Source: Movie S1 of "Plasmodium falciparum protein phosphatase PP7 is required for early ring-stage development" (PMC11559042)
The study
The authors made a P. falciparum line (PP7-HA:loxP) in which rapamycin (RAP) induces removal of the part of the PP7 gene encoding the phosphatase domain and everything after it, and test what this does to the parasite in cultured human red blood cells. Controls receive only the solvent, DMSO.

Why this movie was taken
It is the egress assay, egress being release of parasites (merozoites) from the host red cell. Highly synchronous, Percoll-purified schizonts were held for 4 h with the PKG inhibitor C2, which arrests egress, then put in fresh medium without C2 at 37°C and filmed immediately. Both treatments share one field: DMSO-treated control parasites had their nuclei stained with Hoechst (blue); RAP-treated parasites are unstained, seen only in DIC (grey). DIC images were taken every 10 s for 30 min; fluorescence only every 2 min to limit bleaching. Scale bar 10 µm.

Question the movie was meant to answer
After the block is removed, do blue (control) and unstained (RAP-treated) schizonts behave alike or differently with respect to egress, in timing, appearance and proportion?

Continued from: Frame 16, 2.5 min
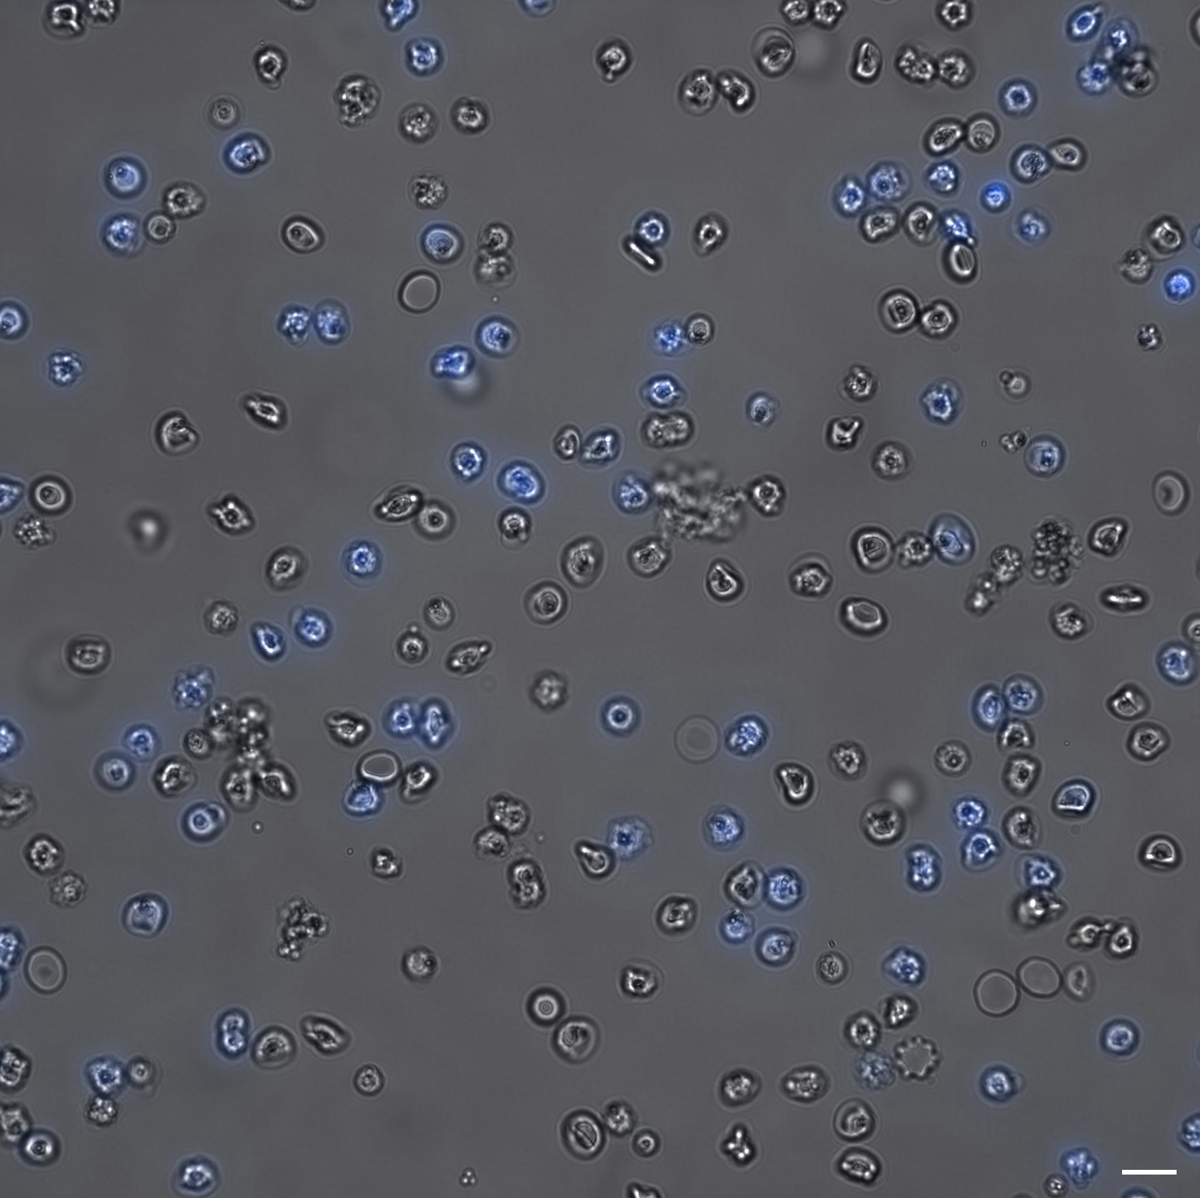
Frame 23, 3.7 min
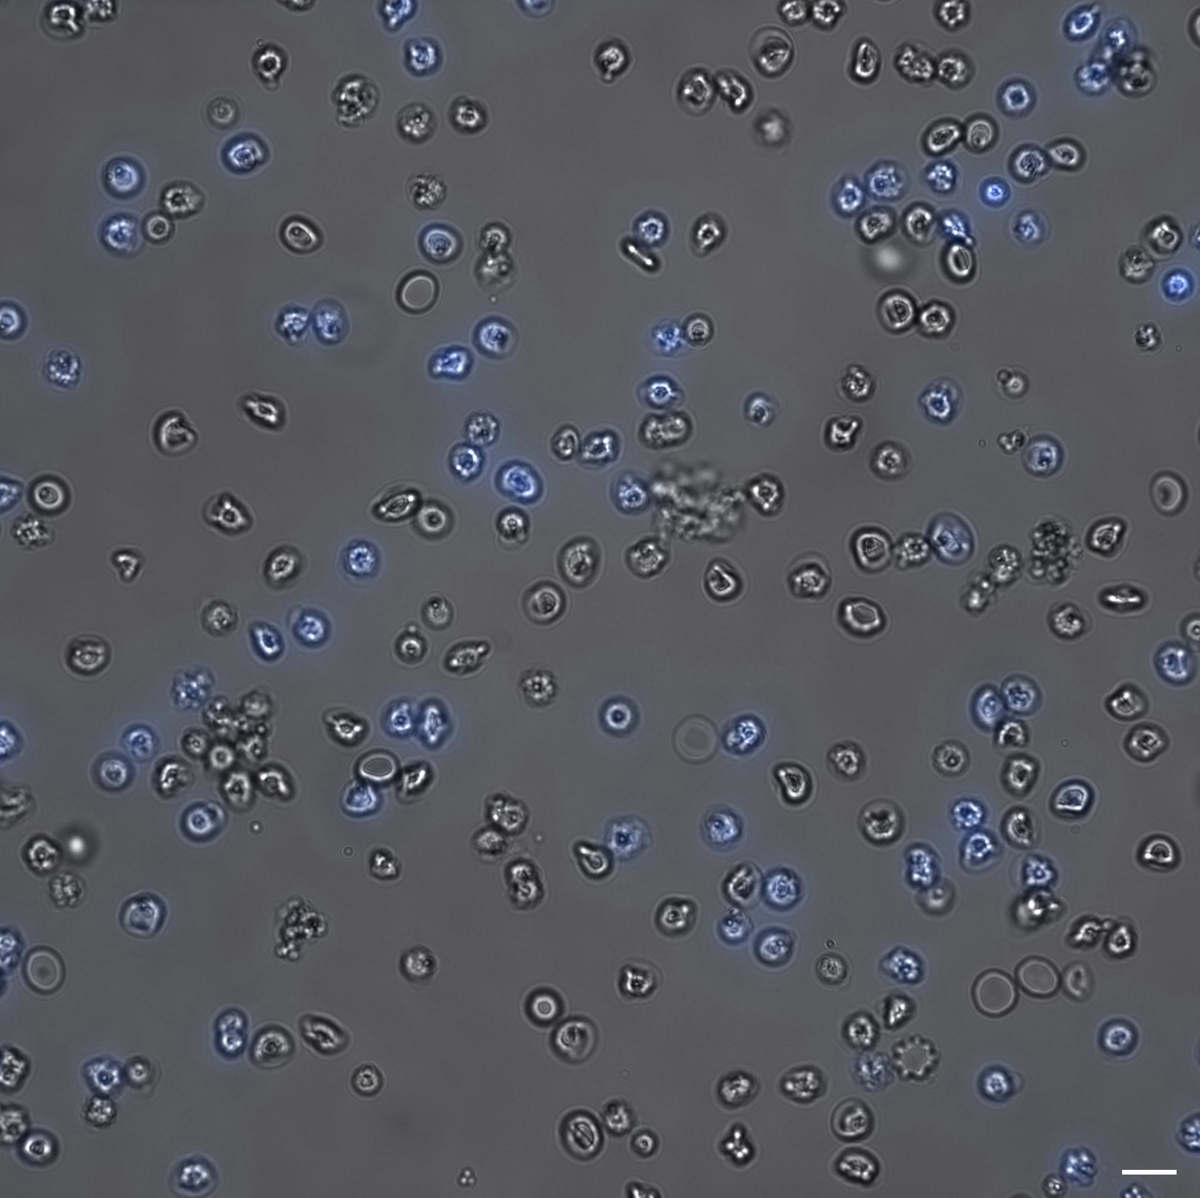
No schizont has completed egress, but one Hoechst-stained control looks closer to it. The isolated control near the left edge, knobbly at 2.5 min, stays granular and becomes somewhat rounder by 3.7 min, with separate merozoites visible inside, while its neighbours hold their shape. In other studies the vacuole rounds up, in a calcium-dependent step, before it ruptures and the host membrane opens (PMC11731718). That is a plausible reading here, but DIC does not show the vacuole membrane and the cell could also have shifted on the glass. It sheds no merozoites, and one cell cannot define a difference between the lines.

RAP-treated schizonts that can be followed keep their outlines and haemozoin, as do most controls. The unstained group at left resolves into separate pigmented cells as its upper members settle, so this is sedimentation, not dispersal. A granular cell landing beside a mid-field control lies within that neighbour's Hoechst glow, so its identity remains uncertain.

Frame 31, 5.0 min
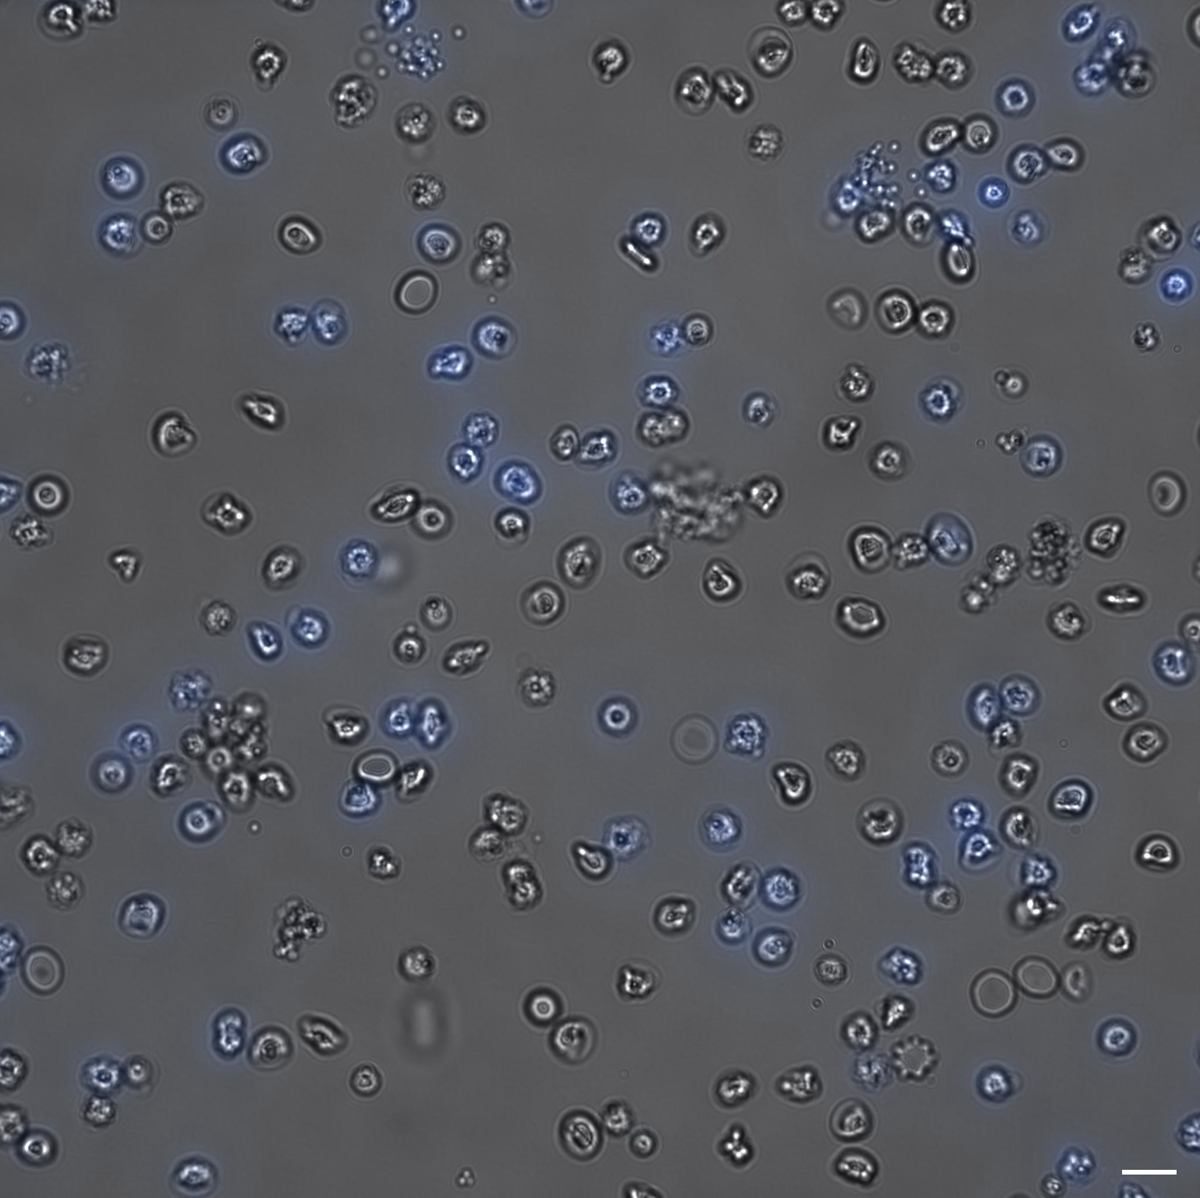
Egress has begun, and the clear ruptures so far are in controls. Two Hoechst-stained schizonts, one near the top edge and one in the upper-right group, are enclosed at 4.0 min and open at 4.2 min, so the boundary fails within one 10 s interval. The upper-right merozoites spread over roughly 15–20 µm by 5.0 min. A quiet lag followed by abrupt release fits a proteolytic cascade that weakens the membranes before the host cell gives way. The pale round bodies around the upper burst are probably merozoites thrown above the focal plane and still sinking.

The left-edge control that rounded earlier loses its outline at about 4.2–4.3 min and becomes a loose cluster with faint wisps beside it, probably membrane remnants. This supports the pre-rupture reading, although its merozoites barely disperse. Another control, beside the pale ghost, becomes more granular by 5.0 min, perhaps approaching rupture.

No RAP-treated schizont visibly bursts; unstained newcomers are settling. This is the first hint of divergence, but most controls also remain enclosed, so a RAP-specific delay or block is not yet established.

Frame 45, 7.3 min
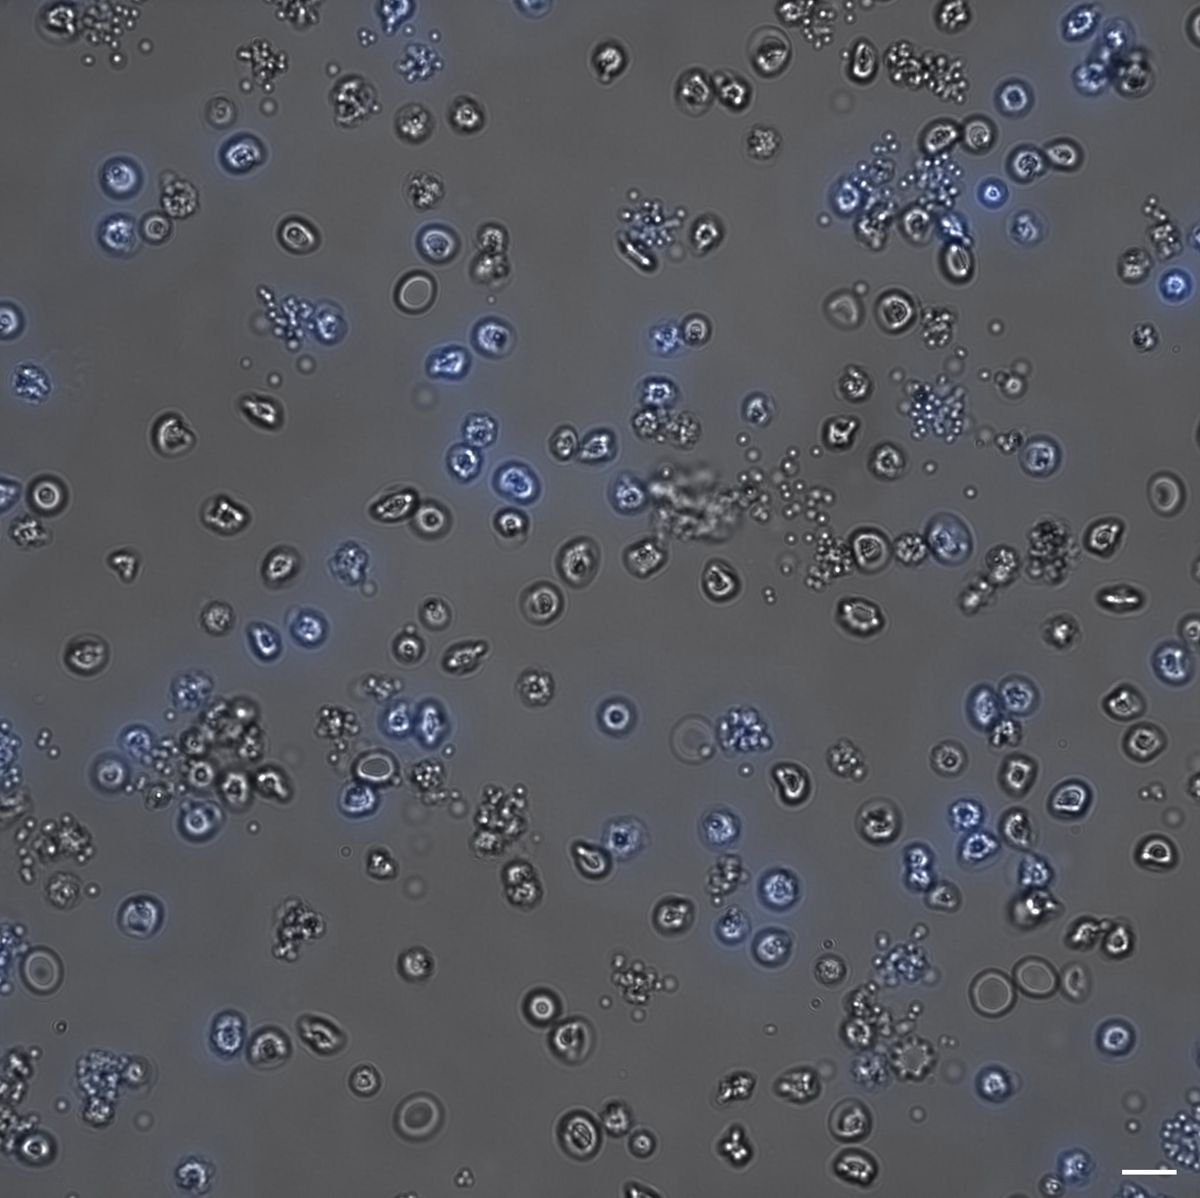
RAP-treated parasites now egress too, so the PP7 phosphatase domain is not strictly required for membrane rupture, assuming excision in these cells. The first unstained schizonts lose their rims at about 5.2 min and scatter merozoites by 5.7 min, some 1–1.5 min after the first controls. By 7.3 min about two dozen RAP-treated and fourteen control schizonts have opened, so the hint of a RAP-specific block is weakened and any delay must be small. Control bursts continue in the upper-right group, mid-field and toward the left.

Many cells of both lines round up and show distinct merozoites just before opening. The angular RAP-treated schizont beside the large granular cluster becomes a smooth rosette at 6.0 min and scatters widely 10 s later, another beside a stained pair does the same between 5.8 and 6.2 min, and a control in the upper-right group rounds at 6.0 min and is open at 6.2 min. Loss of the angular outline probably means that the vacuole has given way or the host skeleton is weakening, and it happens with or without PP7. Several RAP-treated clusters stay clumped, but so does the control beside the ghost, open by 5.2 min, so poor dispersal is not a RAP-specific trait. Many schizonts of both kinds remain enclosed.

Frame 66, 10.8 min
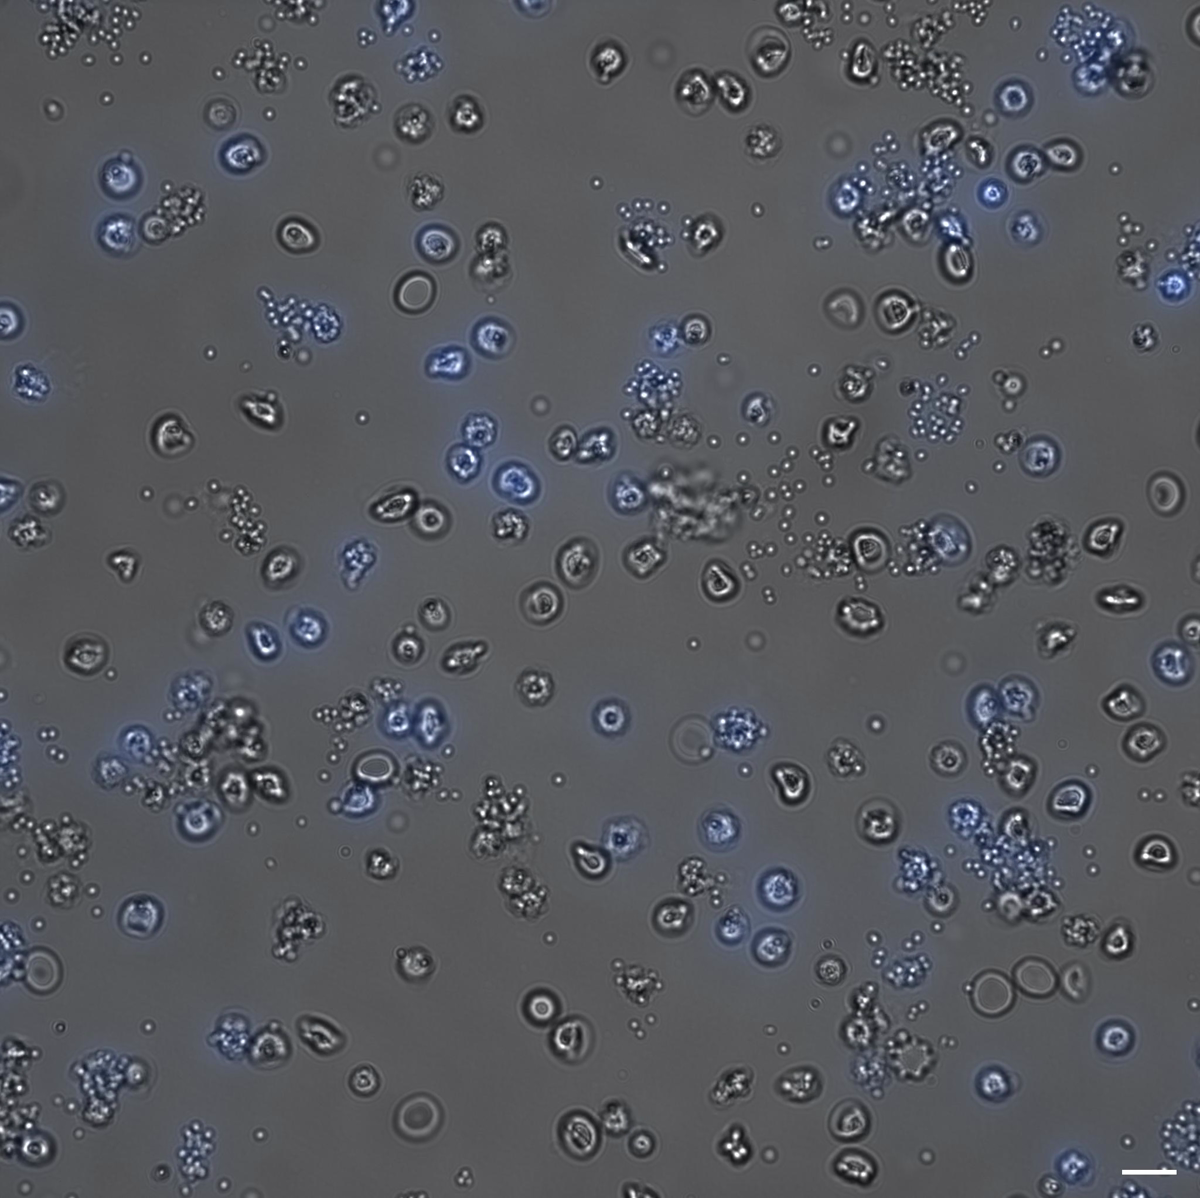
Egress continues in both lines, with cells still crossing the threshold individually. Among controls, members of the lower-right group and one near the lower-left edge release merozoites between 7.5 and 8.2 min, the one above the large granular cluster at about 9.0 min, and a dumbbell-shaped one at lower right rounds at 10.2 min and opens at about 10.5 min. RAP-treated schizonts overlap them: the granular one wedged beside a large control bursts at about 7.5 min, another above it loosens by 8.5–8.8 min, and one below a stained pair opens at about 9.0 min. The wedged cell's merozoites lie within the neighbour's Hoechst glow, but that control stays enclosed.

An angular RAP-treated schizont left of mid-field contracts into a knobbly body at 7.8 min and is open by 8.2 min, so angular shape does not preclude egress. Many other angular, rimmed RAP-treated cells have not changed, though, and several controls also remain enclosed.

Two unstained cells fail differently. One near the left edge pales abruptly at 7.8 min around a compact pigmented body, and one in the upper-right group leaves an empty ghost beside a compact body at 10.0 min. No separate merozoites appear, so these are probably host-cell lysis around immature parasites. A control in the left group also pales at 8.2 min without dispersing, so the pattern is not clearly RAP-specific.

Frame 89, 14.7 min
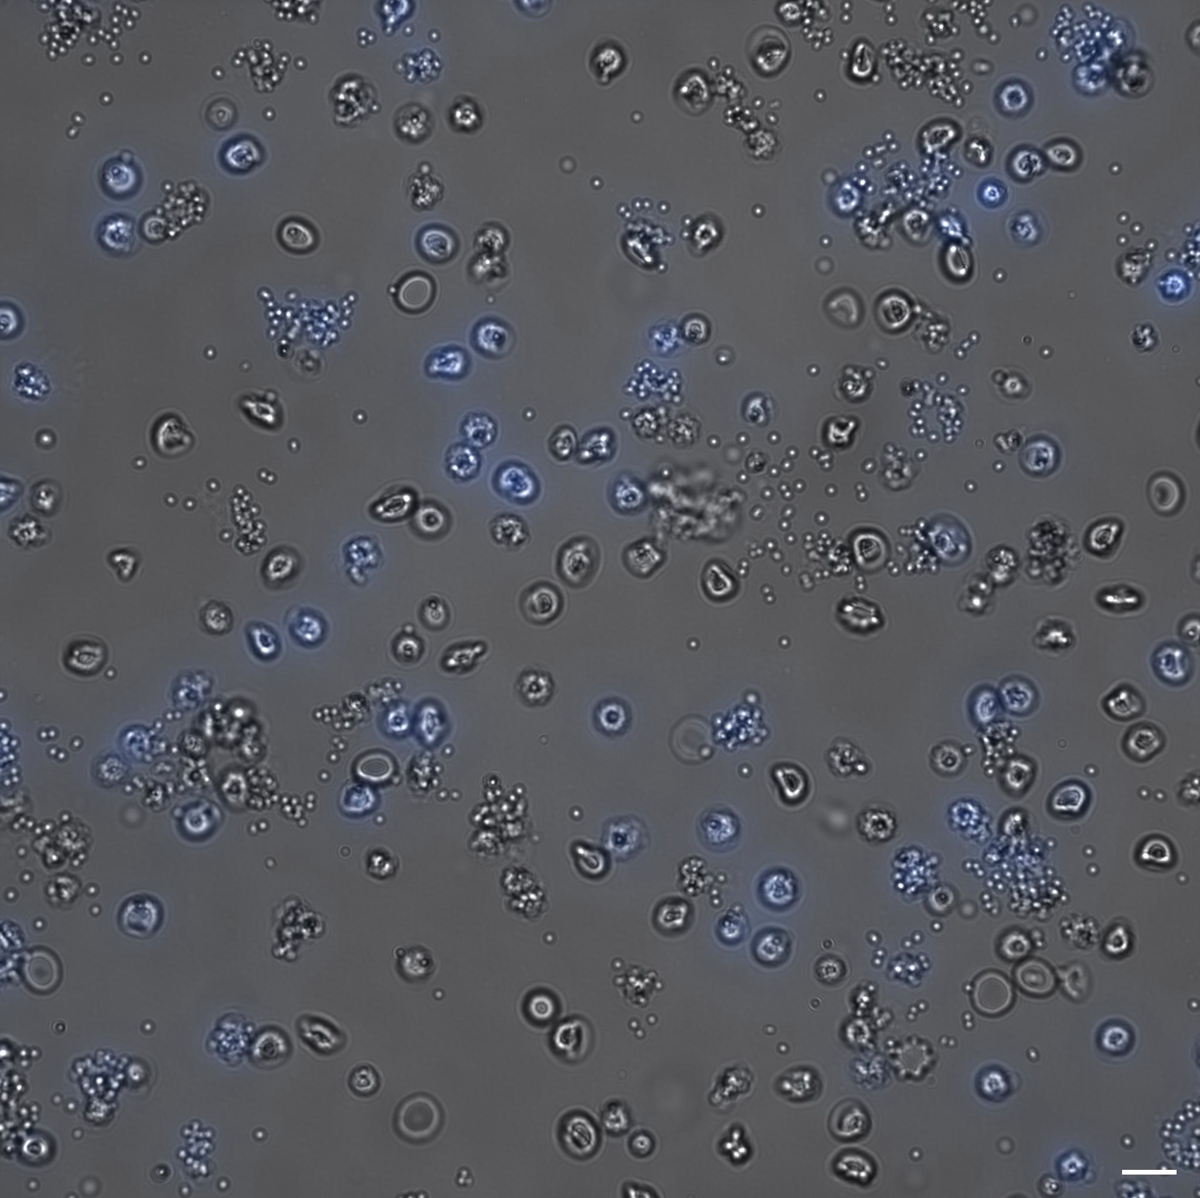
Egress is continuing but at a slower pace, and most clear new ruptures in this interval are in RAP-treated parasites, which weakens the idea of a RAP-specific block further. The one obvious new control burst comes early: the remaining Hoechst-stained schizont in the upper-left cluster, already granular at 10.8 min, is open by 11.2 min and its merozoites mix with those of its neighbour. Over the same 20 s the right-hand RAP-treated cell of the pair near the top bursts. An angular RAP-treated schizont beside the left granular cluster rounds into a rosette at 11.8 min and disperses by 12.2 min. An unstained cell beneath the lower-right stained group opens between 12.5 and 12.8 min, displacing its neighbour as the merozoites spread. Rounding just before release is therefore still the usual final step in parasites lacking PP7.

One RAP-treated cell left of the lower-right stained group loses its broad rim and becomes distinctly granular at about 14.7 min; it is probably opening or about to.

Many schizonts of both kinds remain intact. The later RAP-treated bursts could reflect a modest delay or uneven maturity, but these few events cannot distinguish the two.

